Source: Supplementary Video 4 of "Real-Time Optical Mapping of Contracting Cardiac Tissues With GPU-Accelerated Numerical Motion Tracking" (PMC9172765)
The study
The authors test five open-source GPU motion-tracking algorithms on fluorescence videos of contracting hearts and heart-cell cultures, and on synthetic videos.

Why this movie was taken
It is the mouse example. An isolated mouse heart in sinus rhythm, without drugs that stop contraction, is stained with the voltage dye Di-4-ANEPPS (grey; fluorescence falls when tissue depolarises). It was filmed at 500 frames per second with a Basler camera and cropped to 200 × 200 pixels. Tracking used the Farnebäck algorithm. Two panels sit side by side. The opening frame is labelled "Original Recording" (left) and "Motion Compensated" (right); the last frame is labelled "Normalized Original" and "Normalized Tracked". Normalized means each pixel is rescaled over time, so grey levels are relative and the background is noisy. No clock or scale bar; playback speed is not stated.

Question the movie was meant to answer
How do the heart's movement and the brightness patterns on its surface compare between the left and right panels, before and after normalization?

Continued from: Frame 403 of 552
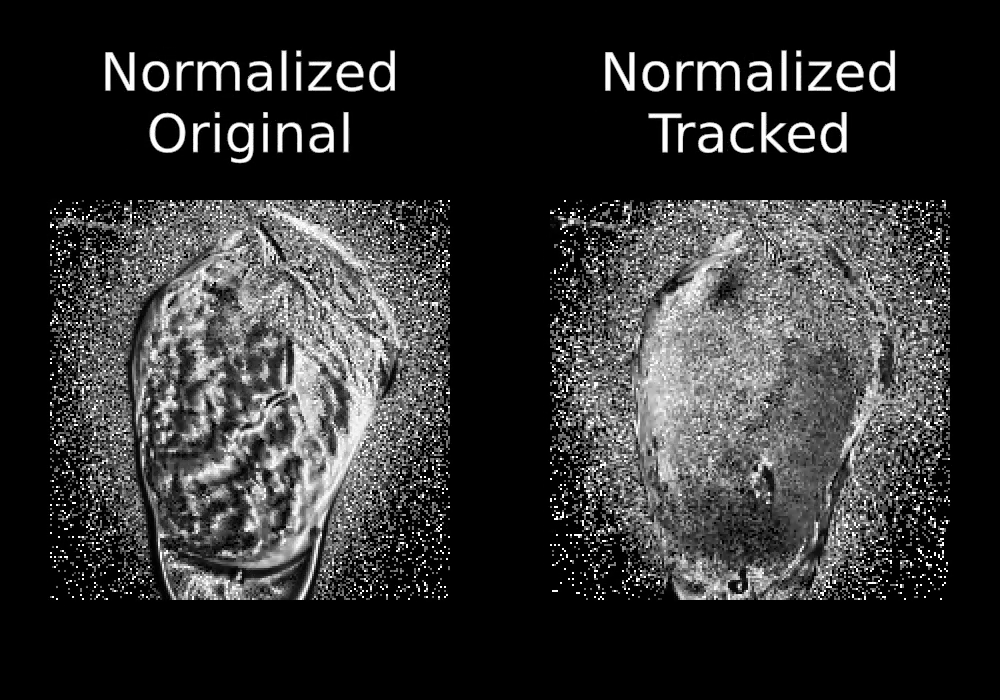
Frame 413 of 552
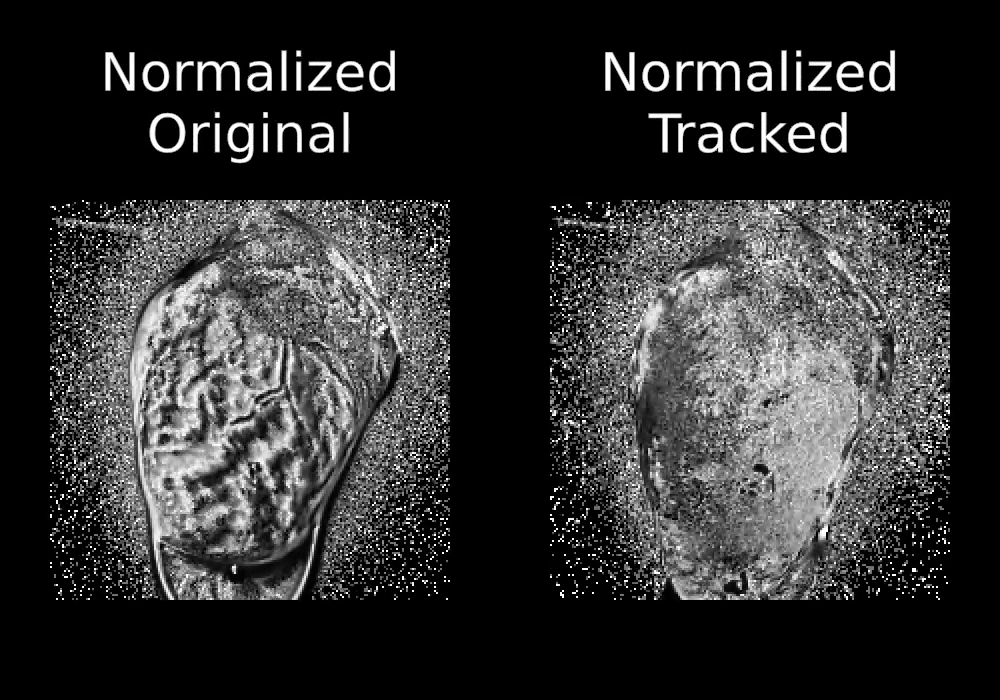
The ventricles move from electrical activation into active contraction, repeating the previous beat. The wall passes the midpoint of its swing around frames 407–410. In the original panel, mid-wall relief is reworked into ridges of partly reversed contrast, the free margin brightens and the lobe-side margin darkens, as expected when shortening muscle pulls the wall toward its free margin.

In the tracked panel, basal tissue beside the dimmer lobe darkens again at frame 407 and the darkening moves toward the lobe at 408. A matching dark patch appears in the uncorrected panel. The same place dimmed at frames 310–311 and 358–360, so the three events are evenly spaced at 48–49 frames, half the ventricular interval. Shading tied to contraction would not explain the middle event, which came in diastole. The simplest reading is atrial tissue firing at about 620 per minute, if frames match, with every second impulse reaching the ventricles. This third event follows the start of the ventricular front by 12 frames, or 24 ms, when the atrioventricular node would probably still be refractory. Late ventricular or retrograde activation remains possible.

The apical darkening deepens, then clears. As it clears, the free wall dims and the lobe-side wall brightens, without a sharp front, again fitting muscle turning under fixed light, although lobe-side repolarisation may contribute.

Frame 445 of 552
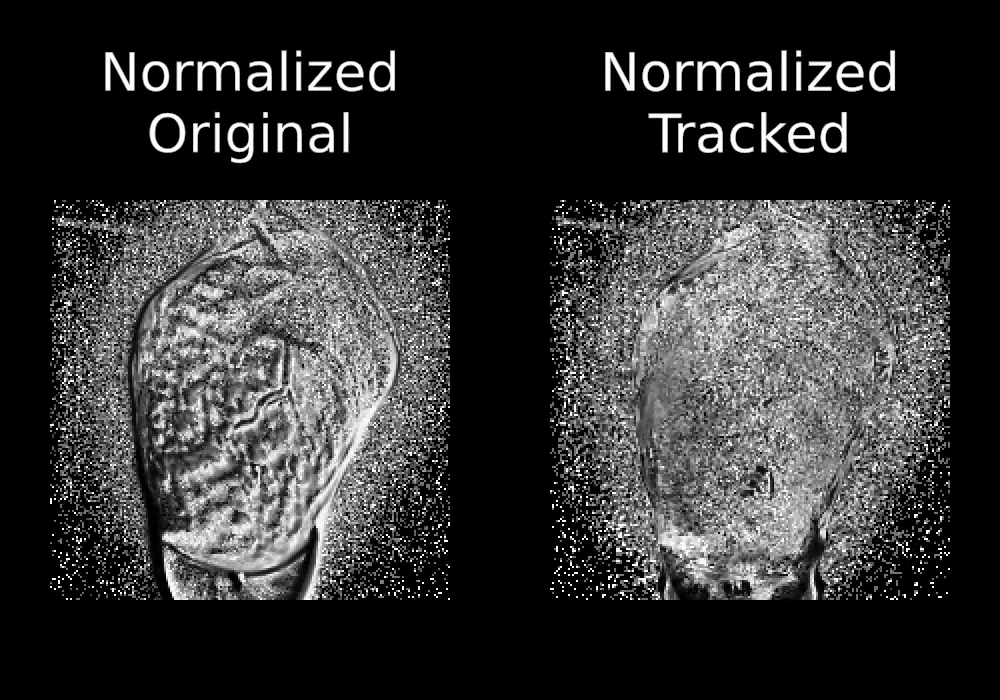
The ventricles reach peak contraction, then relax and begin refilling, as they did one beat earlier. The wall is furthest displaced over about frames 418–426, centred near 421. That is 26 frames after depolarisation reached the lower wall, or 52 ms if movie frames match recorded ones. A quarter of the swing is recovered by frame 432 and about half by frame 445, so half relaxation takes roughly 45 ms. Calcium reuptake by the sarcoplasmic reticulum and cross-bridge release would produce this recoil.

In the original panel, mid-wall relief is strongest at peak displacement and weakest around frame 433, well before the wall is back. Because brightness is scaled against neighbouring times, this dip should not be read as completed relaxation. Ridges then return weakly, with the free margin now dark and the lobe-side margin bright as the wall moves toward the lobe.

In the tracked panel, the free wall and then the base dim while the lower lobe-side wall brightens. The lower wall evens out first and the base last, an order that later apex-to-base repolarisation could produce. However, the lobe-side brightness follows wall displacement, so turning muscle under fixed light remains the better explanation. No second ventricular wave is visible.

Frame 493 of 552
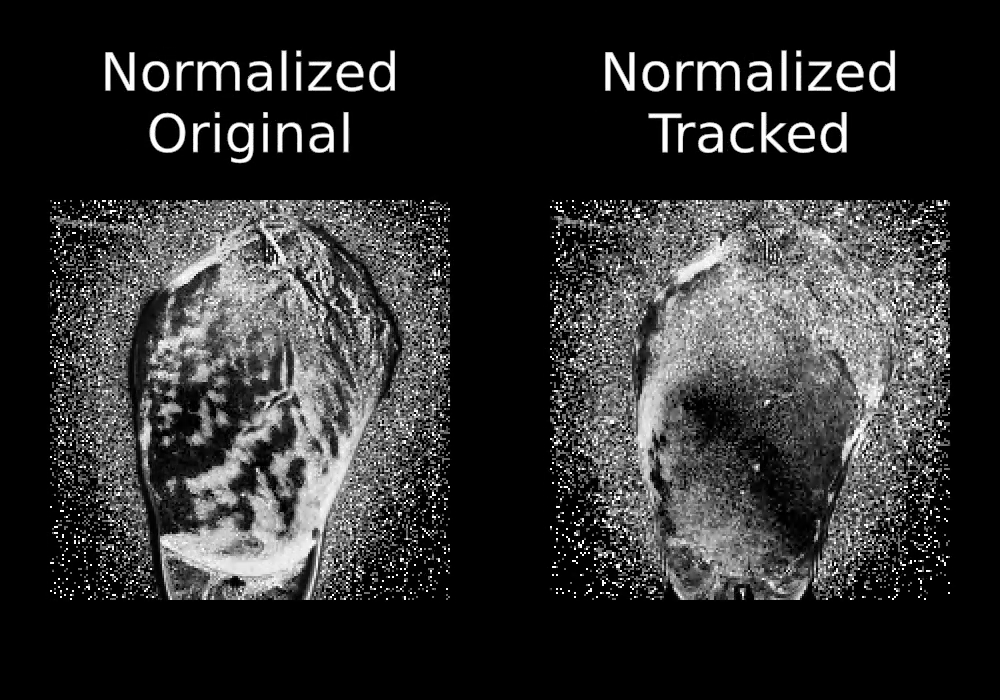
The heart completes another diastole, with a probable atrial signal, and excites its ventricles again. In both panels, basal tissue beside the dimmer lobe darkens at frames 455–457, strongest at 456. This is the fourth event in a series spaced by 48–49 frames, and like that of frames 358–360 it comes while the ventricles are quiet. It supports atrial tissue firing twice per ventricular beat.

The original's wall continues to drift toward the lobe side without reversing, moves faster for a time after the basal signal and is nearly still by about frame 483. That fits atrial contraction adding late filling. Relief fades to a minimum before strengthening again as the wall reaches this end of its travel, and it holds this form until the front arrives. The tracked wall's broad brightening around frames 472–475 is again mainly a step in scaling.

Di-4-ANEPPS then shows a sharp dark front on the lower wall at 492, running at 493 from the mid free wall diagonally to the opposite apical margin. The base is still bright, and lower free-wall muscle has partly recovered. The front matches frames 299 and 396, giving 97 frames per beat, or 194 ms if frames match. It follows the basal signal by 37 frames, as one beat earlier: a constant coupling expected if that impulse was conducted. Three similar fronts suggest a stable His-Purkinje breakthrough.

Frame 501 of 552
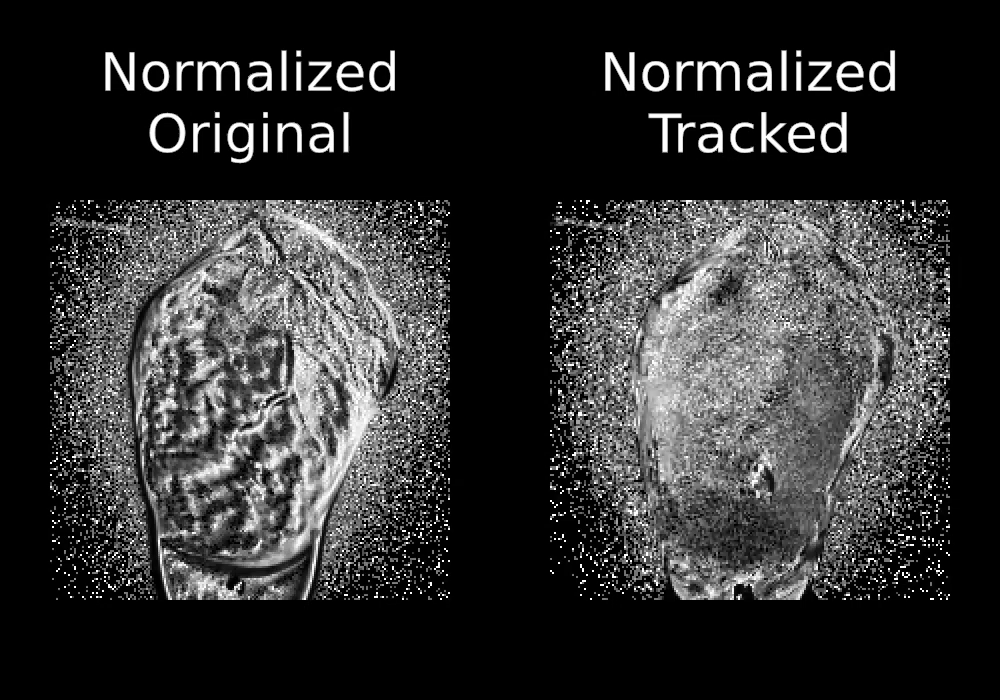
The depolarisation wave finishes crossing most of the visible ventricle, and contraction starts right behind it. In the tracked panel, the Di-4-ANEPPS minimum arches across the upper wall within a frame, then narrows to a rim along the base and lobe-side margin two frames later. Muscle behind it recovers in order: the free wall is brightest first, with the lobe-side wall lagging for several frames. That stagger fits early repolarisation by fast potassium currents following the activation sequence.

The original's broad patches barely change until the front reaches the base, then break into fine ridges as the bright apical band gives way to a dark edge. If frames match, movement follows mid-wall activation by roughly 8–10 ms, plausible for calcium release and cross-bridge engagement.

Apical shading and the small basal dark patch beside the free margin again appear after the front without travelling, favouring changing illumination and edge motion over new activation.

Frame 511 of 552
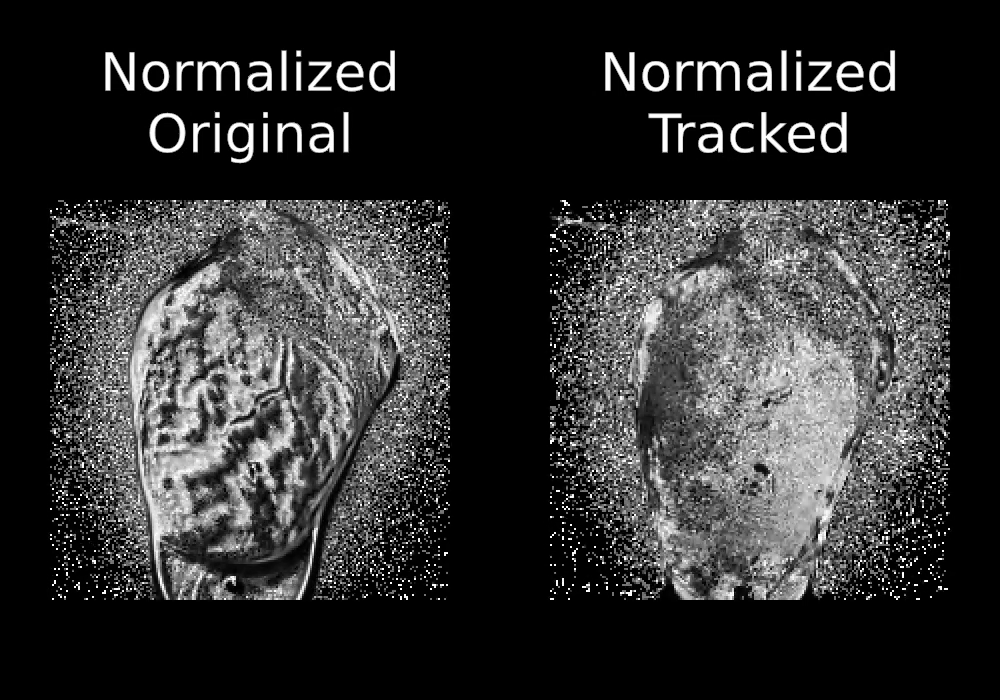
The ventricles move into active contraction on the same schedule as the two earlier beats. In the original panel, the wall crosses the midpoint of its swing around frames 504–507, mid-wall relief is recast into ridges of partly reversed contrast, the free margin brightens and the lobe-side margin darkens, as expected when calcium-activated myofilaments shorten and turn the wall.

In the tracked panel, basal tissue beside the dimmer lobe darkens again at frame 504, the darkening moving toward the lobe at 505, with a matching change in the original. It comes about 8 frames after the main front reached the base, but 48–49 frames after the previous basal signal in diastole. Five such events now keep this even spacing, with two per ventricular beat. Atrial tissue with 2:1 atrioventricular conduction explains the series more simply than slow basal ventricular muscle. Atrioventricular block has been reported in mouse hearts stained with this dye (PMC8222999), but no electrogram confirms it here.

The apical shading then clears while dimming broadens inward from the free margin and the lobe-side wall brightens. These gradual, opposed changes follow the wall's displacement and still favour muscle turning under fixed light, with some lobe-side repolarisation possible.

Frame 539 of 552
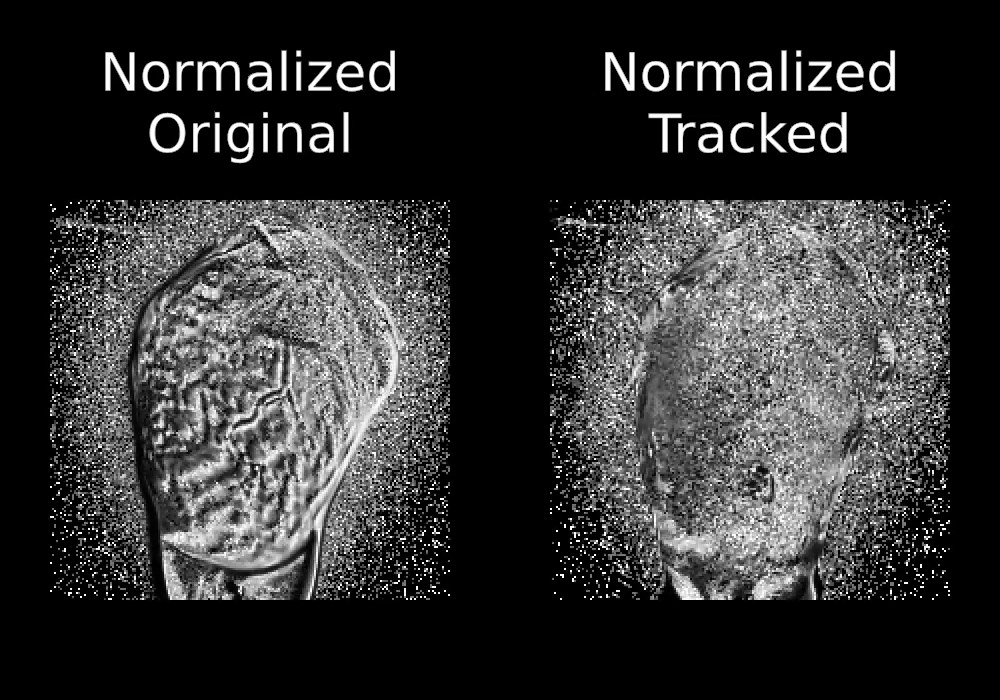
The ventricles reach peak contraction, then relax and begin refilling, closely repeating the two earlier beats. The wall is furthest displaced over about frames 515–523, centred near 518. That is 26 frames after depolarisation reached the lower wall, or 52 ms if frames match. A quarter of the swing is recovered by about frame 531 and half by about frame 540. Half relaxation therefore takes roughly 45 ms, a recoil that depends on calcium reuptake and cross-bridge release.

In the original panel, mid-wall relief peaks with displacement and is weak by about 530, before half the recoil is complete, because brightness is scaled against neighbouring times. Fine ridges then return weakly as the free margin turns dark and the lobe-side margin bright.

In the tracked panel, the dim free wall and base and the bright lower lobe-side wall fade as the wall returns, again favouring turning muscle under fixed light. Slight free-wall dimness persists at the end, which is unsurprising with the wall still about halfway displaced; residual voltage signal need not be invoked. No second ventricular front crosses.

The dimmer lobe's outer edge moves outward and brightens during the recoil, consistent with filling or release from ventricular pull.

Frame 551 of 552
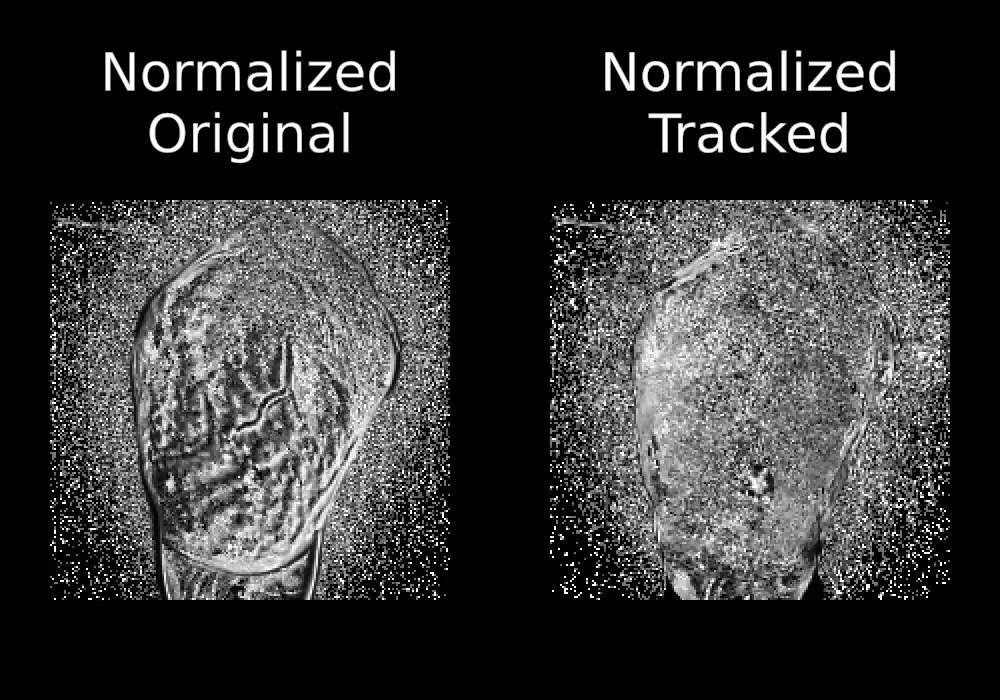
The ventricles continue through diastole, probably untwisting and filling slowly, and the movie ends before another ventricular activation. In the original panel, the wall keeps drifting toward the lobe side without reversing. Ridges soften, most clearly toward the base, while the dimmer lobe's outer rim turns from bright to dark as its edge draws inward, as at this phase one and two beats ago.

In the tracked panel, the free wall passes smoothly from dim to even to bright over about 12 frames (24 ms if frames match), while the lobe-side wall and apical rim dim. In the unscaled recording these same walls also change gradually and in opposite directions with the wall's position. Muscle turning back under fixed light, exaggerated by rescaling, is therefore a better explanation than voltage. No front crosses, as expected if the next is due about 97 frames after frame 493. The basal signal is also still absent, as expected 46–47 frames after it began at 504.

Across the beats seen, tracking removes most displacement relief and exposes a repeatable ventricular depolarisation wave, and a smaller basal signal repeats twice as often. Slow shading and rescaling remain, so these frames cannot time repolarisation securely.

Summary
Ventricular myocytes depolarise, calcium release then engages their myofilaments, and the wall shortens, turns and relaxes. Frames 277–552 replay the recording of frames 1–276 after normalization, so they can be compared frame by frame. Tracked Di-4-ANEPPS fluorescence shows a sharp dark front, probably depolarisation, starting low on the free-margin side at frames 298, 395 and 492. It runs diagonally toward the opposite apical margin and reaches the upper wall about three frames later. The unscaled dip is about 2–4%, and partial recovery behind it fits early repolarisation.

Fronts recur every 97 frames: 194 ms, or about 310 ventricular beats per minute, if movie frames match recorded ones. The wall starts to move about 5 frames after the front, is furthest displaced about 26 frames after it (frames 325, 421 and 518) by roughly 5% of heart length, and takes about another 20 frames to recover half of that. It then drifts back through diastole, with renewed movement that is probably atrial filling, and rests for about ten frames before the next front.

Basal tissue beside the dimmer lobe shows a smaller, brief dark signal at frames 310, 358–359, 407, 455–456 and 504–505. Its even spacing of 48–49 frames is half the ventricular interval. It is probably atrial, with every second impulse conducted, but no electrogram proves this.

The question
The movie answers clearly for movement and the depolarisation pattern, but only partly for later signals. Before normalization (frames 1 to 276), the left heart's apex and lower wall swing toward the free margin, lift and return, whereas the right heart stays nearly still; staining dominates both and the wave is hard to see by eye. After normalization, sliding dye gives the left ventricle an embossed pattern that hides the front's shape. The right ventricle is smoother and reveals the matching diagonal front at frames 299, 396 and 493. The basal signal appears on both sides.

Some normalized patterns mislead. The right ventricle brightens from apex to base about 20 frames before each front (around frames 278–281, 375–378 and 472–475) with little counterpart over most of the ventricle before normalization; rescaling within a moving time window reproduces it. Relief on the left falls sooner than the wall actually returns. Slow opposed shading on the right (frames 317, 345, 413 and 551) follows wall position, so it is mostly lighting on turning muscle. Tracking removes displacement but not lighting changes, so repolarisation cannot be timed securely.

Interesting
1. The front takes nearly the same oblique route in three beats. A fixed His-Purkinje breakthrough low on the wall could explain this; mouse hearts usually break through near the apex, less often higher on the free wall (PMC7957598). I am confident of the repeat, moderately of the cause. Panoramic mapping with an ECG, under sinus rhythm and ventricular pacing, should show whether the route changes when the conduction system is bypassed.

2. The basal signal occurs twice per ventricular beat. Atrial firing near 620 per minute with 2:1 atrioventricular conduction fits the even spacing and the constant 37-frame (74 ms) delay to the next front. Atrioventricular block has been reported in mouse hearts stained with this dye (PMC8222999). I am confident of the repeat and moderately of the cause; that atrial rate would be fast for an isolated heart, and late ventricular or retrograde activation could mimic alternate events. Atrial and ventricular electrograms before and after staining would decide: two atrial deflections per ventricular one are expected.

3. Wall movement picks up in late diastole, after the basal signal, then stops before the front. Atrial filling is likely, but elastic recoil of the mounted heart is possible; my confidence is low to moderate. Record ventricular pressure and vary atrioventricular delay by pacing. Filling-related movement should follow the atrial beat and change with ventricular load.

